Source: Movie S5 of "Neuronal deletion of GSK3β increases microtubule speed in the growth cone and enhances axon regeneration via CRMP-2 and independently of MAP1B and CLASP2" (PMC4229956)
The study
The authors ask how the kinase GSK3β and proteins it phosphorylates affect microtubules in growth cones and axon growth after injury, using cultured dorsal root ganglion (DRG) neurons and rodents with spinal cord injury.

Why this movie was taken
It compares microtubule growth in growth cones of cultured DRG neurons from adult mice. Three panels, left to right: wt/wt (cre+ control with normal GSK3β); lox/lox (GSK3β deleted in cre-expressing neurons); lox/lox+T514D-CRMP2 (same deletion, plus a CRMP-2 mutant in which threonine 514, a GSK3β site, is replaced by aspartate to mimic phosphorylation). All neurons express EB3-mCherry (red), which binds the ends of growing microtubules; moving spots (comets) mark microtubules that are polymerising. Spinning disk confocal, 37°C, one frame every 2 s for 200 s (100 frames). Scale bar 5 µm.

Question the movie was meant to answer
Does microtubule growth in the growth cone differ between neurons with and without GSK3β, and does the CRMP-2 mutant make any difference in neurons lacking GSK3β?

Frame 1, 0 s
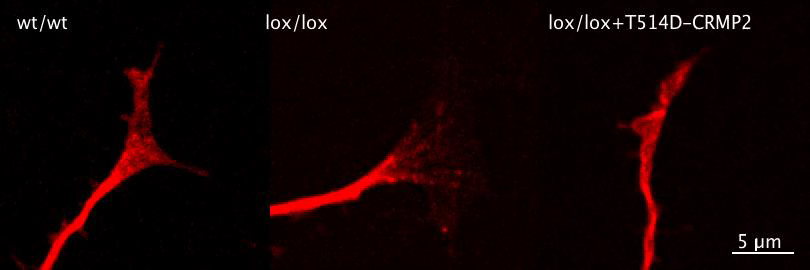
Each adult DRG axon ends in a growth cone, where microtubules leave the tight shaft bundle and polymerise, plus ends first, toward an actin-rich periphery. Known from other work, actin retrograde flow and microtubule collapse oppose this advance, and microtubules that persist in the periphery support axon extension. EB3-mCherry binds the growing tips, so a spot that travels reports polymerisation; unbound EB3 fills the cytoplasm. GSK3β phosphorylates microtubule regulators, including CRMP-2, whose binding to tubulin weakens when T514 is phosphorylated. Deleting the kinase should leave CRMP-2 more active, and T514D tests whether losing phosphorylation at that site accounts for any change.

At the start, the wt/wt cone is compact, with EB3 finely mottled in its central region and extending into two tapering processes. The lox/lox axon splays into a broad, faint fan, where discrete EB3 puncta, some in radial rows, lie well ahead of the shaft; its microtubules have probably spread into a thin periphery. The T514D-CRMP2 cone is slender, with EB3 confined to a narrow tip and a small side branch. EB3 is dense in all three shafts, where packed cytoplasm and microtubules would hide individual comets. One frame cannot show which puncta are growing ends, and one cone per genotype may reflect individual variation.

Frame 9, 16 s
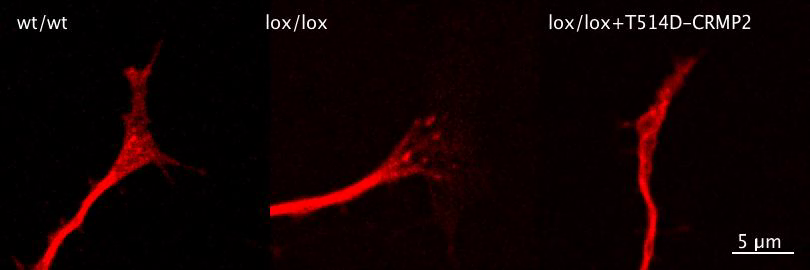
Microtubule ends turn over most visibly in the lox/lox cone. The outermost EB3 puncta of its fan are lost one after another within about 6–12 s, while brighter puncta, some at the ends of radial streaks, appear closer to the shaft and shift between frames. This supports the puncta being polymerising plus ends spread across the fan. EB3 leaves an end when growth stops, so lost puncta could mean pausing, shrinkage or drift out of focus, and do not show that the microtubules withdrew.

The wt/wt cone keeps its outline but sends out a filopodium about 2 µm long beside its side process from about 8 s, probably driven by actin because no bright comet leads it. Most of its EB3 mottling rearranges without direction, but one brighter spot below the leading process has moved outward about half a micrometre by 16 s, so at least one end is probably growing there too.

In the T514D-CRMP2 cone the side branch shortens and loses EB3, and spots flicker along the narrow tip. None of the three cones has clearly advanced, as expected over 16 s.

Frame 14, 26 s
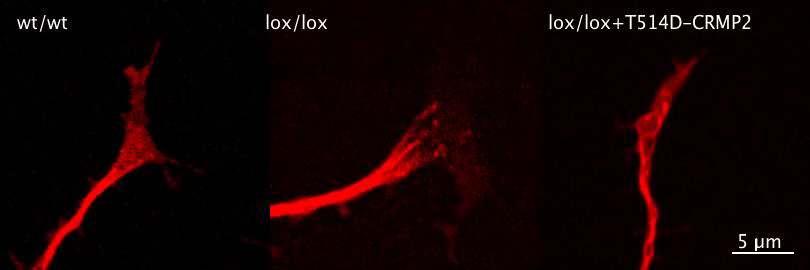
Microtubules in the lox/lox cone are now polymerising outward mainly towards one side, so the cone begins to turn. A bright EB3 punctum on a central radial streak moves about 1.1 µm away from the shaft over 10 s, and the tip of the streak on one edge of the fan also advances. About 0.1 µm/s is close to EB3 speeds reported in adult DRG neurites (0.09 µm/s; PMC12876149), strengthening the comet reading. On the opposite edge, a streak brightens at its end at 20 s but is lost by 24–26 s, and there the faint periphery pulls up from its anchored tip, leaving a thin remnant attached. Growth has probably ended on that side as the lamella withdraws, though an abrupt brightening at 26 s may include a focus change.

The wt/wt cone holds its outline, but the brighter spot below its leading process runs on outward by about 0.9 µm, at 0.09 µm/s, and is lost by 26 s, as expected of a growing end that pauses. In the T514D-CRMP2 cone, EB3 forms short strands along the neck and tip, suggesting microtubules held nearly parallel rather than splayed. Neither cone visibly advances.

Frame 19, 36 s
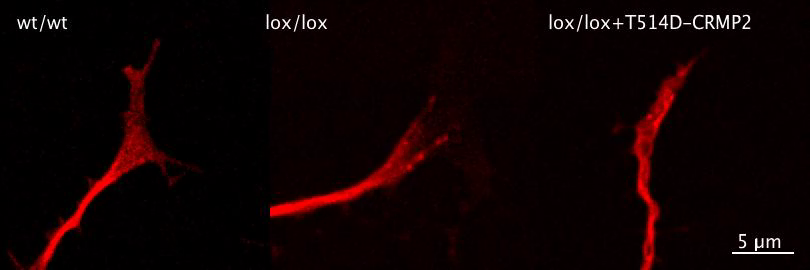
Polymerisation in the lox/lox cone is now uneven from one microtubule group to the next. Along the edge where a punctum was lost earlier, a pair of EB3 puncta advances roughly 1 µm between 28 and 36 s, brightest at 34 s, which again fits plus-end growth near 0.1 µm/s. A punctum behind them barely moves, perhaps because its microtubule grows against rearward actin flow. Two central puncta move outward until about 32 s, then largely lose EB3, suggesting pausing or the start of shrinkage. On the other edge the tip creeps out by about half a micrometre as it fades. The fan now resolves into two diverging arms, but the whole cone is dimmer at 36 s, so focus may exaggerate the loss between them.

In the T514D-CRMP2 cone, puncta become sharper within the narrow tip by 34–36 s, probably as growing ends enter it, still confined along its axis. The wt/wt cone shows shifting mottling without clear outward runs.

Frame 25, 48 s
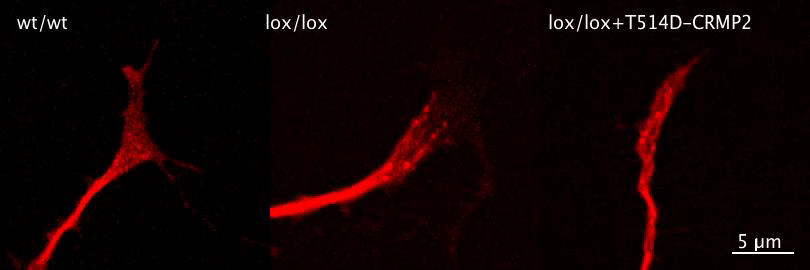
Growing ends repopulate the lox/lox cone, now on its turning side. EB3 puncta appear between the two arms from 38 s, and by 42 s several sit in staggered rows near the distal margin, so the earlier split was partly transient or a focus effect. The outer punctum along one edge advances about 0.6–0.8 µm in 6 s, as fast as the earlier runs, so rearward actin flow is not cancelling its growth. A punctum ahead of that arm is bright at 44 s but lost by 46 s. The dense, EB3-filled zone has moved forward by roughly 4 µm since the start, mostly while the fan's directions converged. On the abandoned side the faint veil narrows to a thin rim, consistent with lamella withdrawing where the microtubules have left.

In the wt/wt cone, the short side projection keeps its swollen tip, and a faint thread several micrometres long appears beyond it from about 42 s. That is fast for filopodial growth, so it may have swung into focus. EB3 brightens across the base of the leading process at 40–44 s, then fades. EB3 in the T514D-CRMP2 cone shifts from strands to puncta, still confined to the narrow tip. Neither of these two cones clearly advances.

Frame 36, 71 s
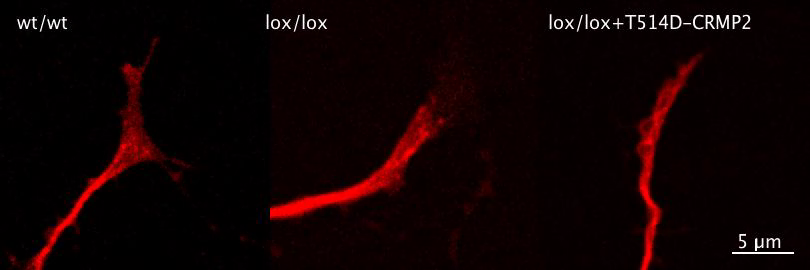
The lox/lox microtubules go on polymerising as their two groups draw together. By 57 s one arm carries a file of at least four EB3 puncta, probably successive ends growing along a shared path. A bright one midway appears to advance roughly 1.4 µm by 71 s, again near 0.1 µm/s, although close spacing makes its identity uncertain. The outermost punctum gains little after 57 s and is faint by 67 s, suggesting a pause, shrinkage or drift out of focus. By 71 s the gap between the arms has largely closed and discrete comets are fewer. The microtubules may be bundling as the cone narrows, though out-of-plane tilt would look similar.

In the wt/wt cone, EB3 concentrates centrally by 71 s without clear outward runs, while the long side thread fades and the shorter projection forks. The T514D-CRMP2 neck shows small loop-like outlines, either bent microtubules or membrane folds, and puncta remain within its narrow axis. Neither cone clearly advances.

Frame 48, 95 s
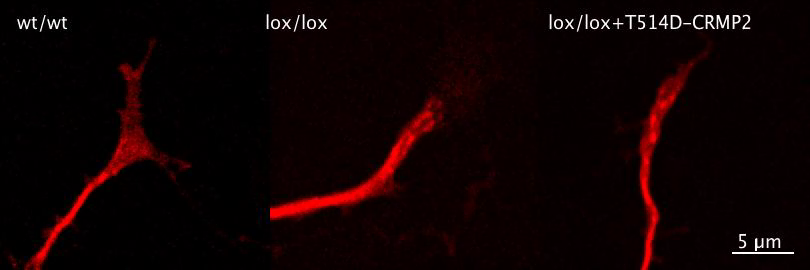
The lox/lox microtubules are now packing into a nearly parallel column while still polymerising at its end. The EB3-filled distal axon narrows by about a quarter, and EB3 resolves into two close files by 87–95 s, supporting bundling over tilt. Three bright puncta appear at the tip by 83 s. The outermost moves on about half a micrometre, then fades, so that growth was brief. A punctum at the neck holds its place from 83 to 91 s, perhaps growth balanced by rearward transport, or not a comet at all. By 95 s the files end in small curved outlines, possibly bent microtubules. The faint veil persists ahead, but no comet clearly enters it.

The T514D-CRMP2 tip whips out a thin curved process, more than 1 µm beyond its earlier end, from about 75 s. No comet leads it, so it is probably actin-driven, while EB3 near the tip falls by about half and bright EB3 stays behind in the narrowing neck.

In the wt/wt cone an EB3 punctum runs about 1 µm up one edge of the leading process between 73 and 85 s, at 0.085 µm/s, a clear growing end. From 73 s the two side processes also meet near their tips and enclose a gap about 0.8 µm across.

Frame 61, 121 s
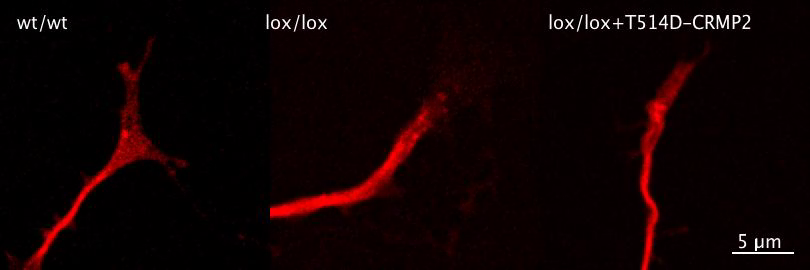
The lox/lox microtubules keep polymerising after bundling, mostly along the column. EB3's two files blur together by 103 s, then separate puncta return. The outermost advances about 0.9 µm from 109 to 121 s, at 0.07 µm/s, slowing and dimming at the end, just ahead of the dense column. Another on the column's side moves about 0.5 µm from 113 to 117 s before its track is lost. Growth therefore continues, now reaching slightly beyond the bundle into the faint periphery. The curved outlines at 95 s give way to puncta within 4 s, making bent microtubules less likely there.

In the T514D-CRMP2 cone, the distal tip broadens and fills with diffuse EB3 by 113 s, while the brightest EB3 gathers in a knot at the neck, and the curved process has begun to shorten by 121 s. Cytoplasm has probably entered without many growing ends; the knot could be looped microtubules or a membrane fold.

In the wt/wt cone a bright EB3 spot on one flank, at the base of the leading process, persists from about 99 s and creeps outward less than 1 µm, at about 0.03 µm/s. That is slow and long-lived for a comet, so it may be a bundle end or slowly advancing microtubules.

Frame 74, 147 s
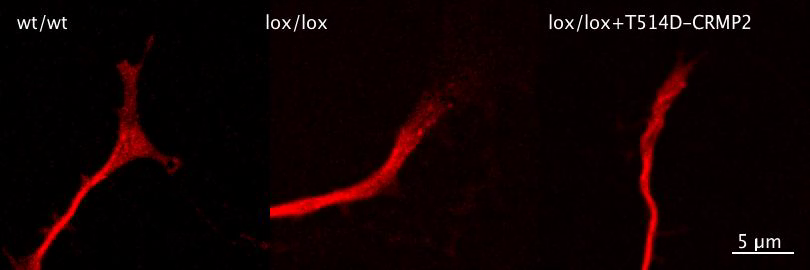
The lox/lox microtubules loosen again near the tip while still polymerising outward. By 129–133 s dense EB3 has drawn back toward the bend, and the column beyond it widens modestly into two files of puncta, dimmer and more mottled by 147 s. Bundling was therefore reversible, although a focus shift could contribute to the dimming. A faint leading punctum, or a succession of ends on one path, moves about 1.4 µm farther into the periphery from 121 to 149 s, at 0.05 µm/s. Individual ends can thus lead while the bulk of the microtubules stays back, the slower pace perhaps reflecting rearward flow at the margin.

In the T514D-CRMP2 cone, the curved process has shortened to its earlier length by 127 s, and the neck knot opens by 129 s into wavy strands. EB3 then brightens 2–3 µm beyond it, with a streak along one edge of the formerly diffuse tip at 139 s. Microtubules have probably followed the cytoplasm in, by growth or by straightening, but they stay within a narrow axis and the tip does not advance.

The wt/wt gap between the two side processes tightens into a ring about 1 µm across by 139–147 s as the second projection shortens. Its origin in two joined processes favours a membrane loop over a looped microtubule.

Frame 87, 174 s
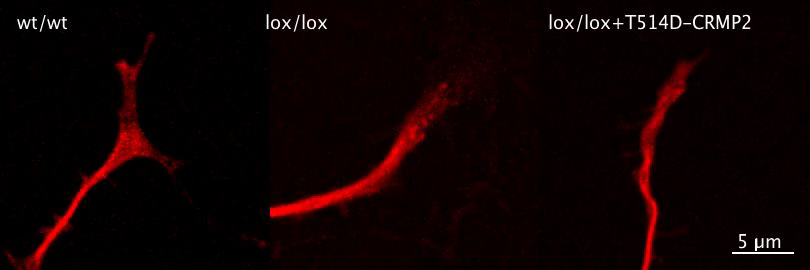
The lox/lox microtubules keep polymerising in short runs within a loosely bundled column. Dense EB3 reaches one shoulder of the column at 156 s, then a tight cluster of puncta appears midway along the opposite edge by 166 s. These shift at most about half a micrometre by 174 s, so growth there may be nearly balanced by rearward flow. A more distal punctum advances about 0.4 µm from 166 to 170 s, again near 0.1 µm/s. The bright punctum at the tip by 174 s lies too far ahead to be the same end, and probably began growing, or came into focus, separately.

In the T514D-CRMP2 cone, the thin process beyond the tip holds its length, while EB3 behind it stays axial and brightens towards the tip's shoulder from about 160 s, probably as microtubules gather there. The neck kinks more sharply by 174 s, perhaps as the microtubule bundle buckles under compression.

At the base of the wt/wt leading process, EB3 forms a short streak along the same edge at 152–154 s, fading by 156 s, so growth there is again brief. The ring on its side process narrows but remains open, which fits a membrane loop slowly closing.

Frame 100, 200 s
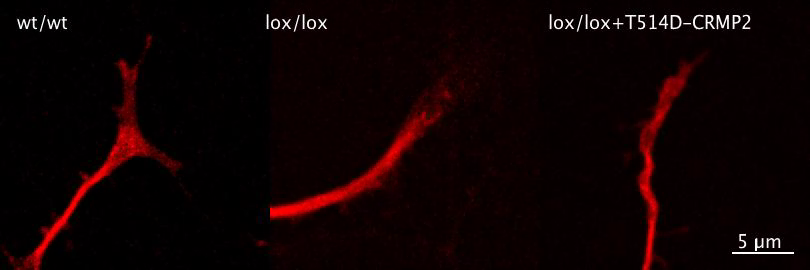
The lox/lox microtubules keep polymerising in short outward runs to the end of the movie. One EB3 punctum in the cluster along the column's edge appears to advance about 0.7–1 µm from 174 to 182 s, before the comets blur at 186 s. Two more distal puncta gain about half a micrometre from 192 to 196 s, then one largely stalls. These runs again fit 0.1 µm/s or slightly less, while the earlier tip punctum is lost by 178 s, so growth is renewed with little net advance in this interval. Small hooked outlines at 200 s are too brief to call bent microtubules.

The T514D-CRMP2 neck develops a tighter zigzag by 192–200 s, consistent with continued buckling, though axon slackening could do the same. EB3 stays axial. The wt/wt ring closes between about 186 and 196 s, leaving a blunt side process, so it was most likely a gap between joined membranes.

Across the movie, EB3 moves outward most consistently without GSK3β, along paths that begin widely splayed and converge as that cone turns. The wt/wt cone shows only occasional outward runs, at similar speeds, and EB3 with T514D stays axial. This fits CRMP-2 acting downstream, but single cones cannot establish it, and dense EB3 may hide comets in the other two.

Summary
Growth-cone microtubules polymerise outward from the shaft. EB3 marks their growing ends, while unbound EB3 also fills the cytoplasm. In the lox/lox cone, microtubules first spread across a broad fan (0 s), then converged towards one side as the cone turned by roughly 30° (0–48 s) and the lamella they left behind withdrew to thin remnants. The EB3-dense zone moved forward about 4 µm in that time, then changed little. EB3 comets made short runs of about 0.4–1.4 µm, mostly at 0.05–0.1 µm/s, then faded or stalled. The microtubules packed into a narrow column by 95 s and loosened again by 147 s, while a few leading ends crept farther (109–149 s).

The wt/wt cone kept its forked outline and fine EB3 mottling, with occasional outward runs at about 0.09 µm/s (12–24 s and 73–85 s). Two of its side processes joined at 73 s, enclosing a gap that tightened into a ring and closed by about 196 s. The T514D-CRMP2 cone held EB3 along a narrow axis, extended and withdrew a curved process without a leading comet (75–127 s), and developed a zigzag neck by 192–200 s.

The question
The movie answers it partly. Without GSK3β, outward comets were the easiest to follow and the most widely spread early on (0–48 s), and the EB3 pattern as a whole drifted outward, whereas in the other two cones it showed almost no average drift. The few wt/wt comets I could follow were about as fast as those in lox/lox and close to published adult DRG rates (0.09 µm/s; PMC12876149), so this movie shows more traceable growth without GSK3β, not clearly faster growth. With T514D-CRMP2, EB3 stayed axial throughout (0, 36, 147 and 200 s), which fits phosphorylation of CRMP-2 at T514 acting downstream of GSK3β. However, this cone was already narrow at the start, the lox/lox cone also narrowed, and dense EB3 may hide comets. In a wild-type cone from the same study expressing GFP-EB3, comets are plentiful, so their scarcity here may belong to this cone. Tracking many cones per genotype, with wild-type CRMP-2 as an expression control, would be needed.

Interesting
1. The lox/lox cone turned while its microtubules vanished from one side and the lamella there withdrew (12–71 s). I am fairly sure of the turn, less sure whether microtubule loss led or followed the lamella. Imaging tubulin, actin and EB3 together, with and without myosin II inhibition, would test the order and also why the bundle later tightened and loosened (95 and 147 s).

2. After about 48 s, repeated lox/lox growth moved the dense microtubule zone little, and some puncta barely moved (174 s). Rearward flow may cancel growth, or the runs may simply be short. I am fairly sure of the stalling but unsure of the mechanism. Speckle imaging of tubulin and actin alongside EB3 would separate growth from transport.

3. The T514D-CRMP2 neck, already bent at the start, kinked further (174–200 s), suggesting a bundle buckling under compression, although a slackening axon is equally possible. I have low confidence in the cause. Severing the axon by laser near the kink, or inhibiting myosin II, and watching whether it straightens would test this; more cones would show whether kinking depends on the mutant.

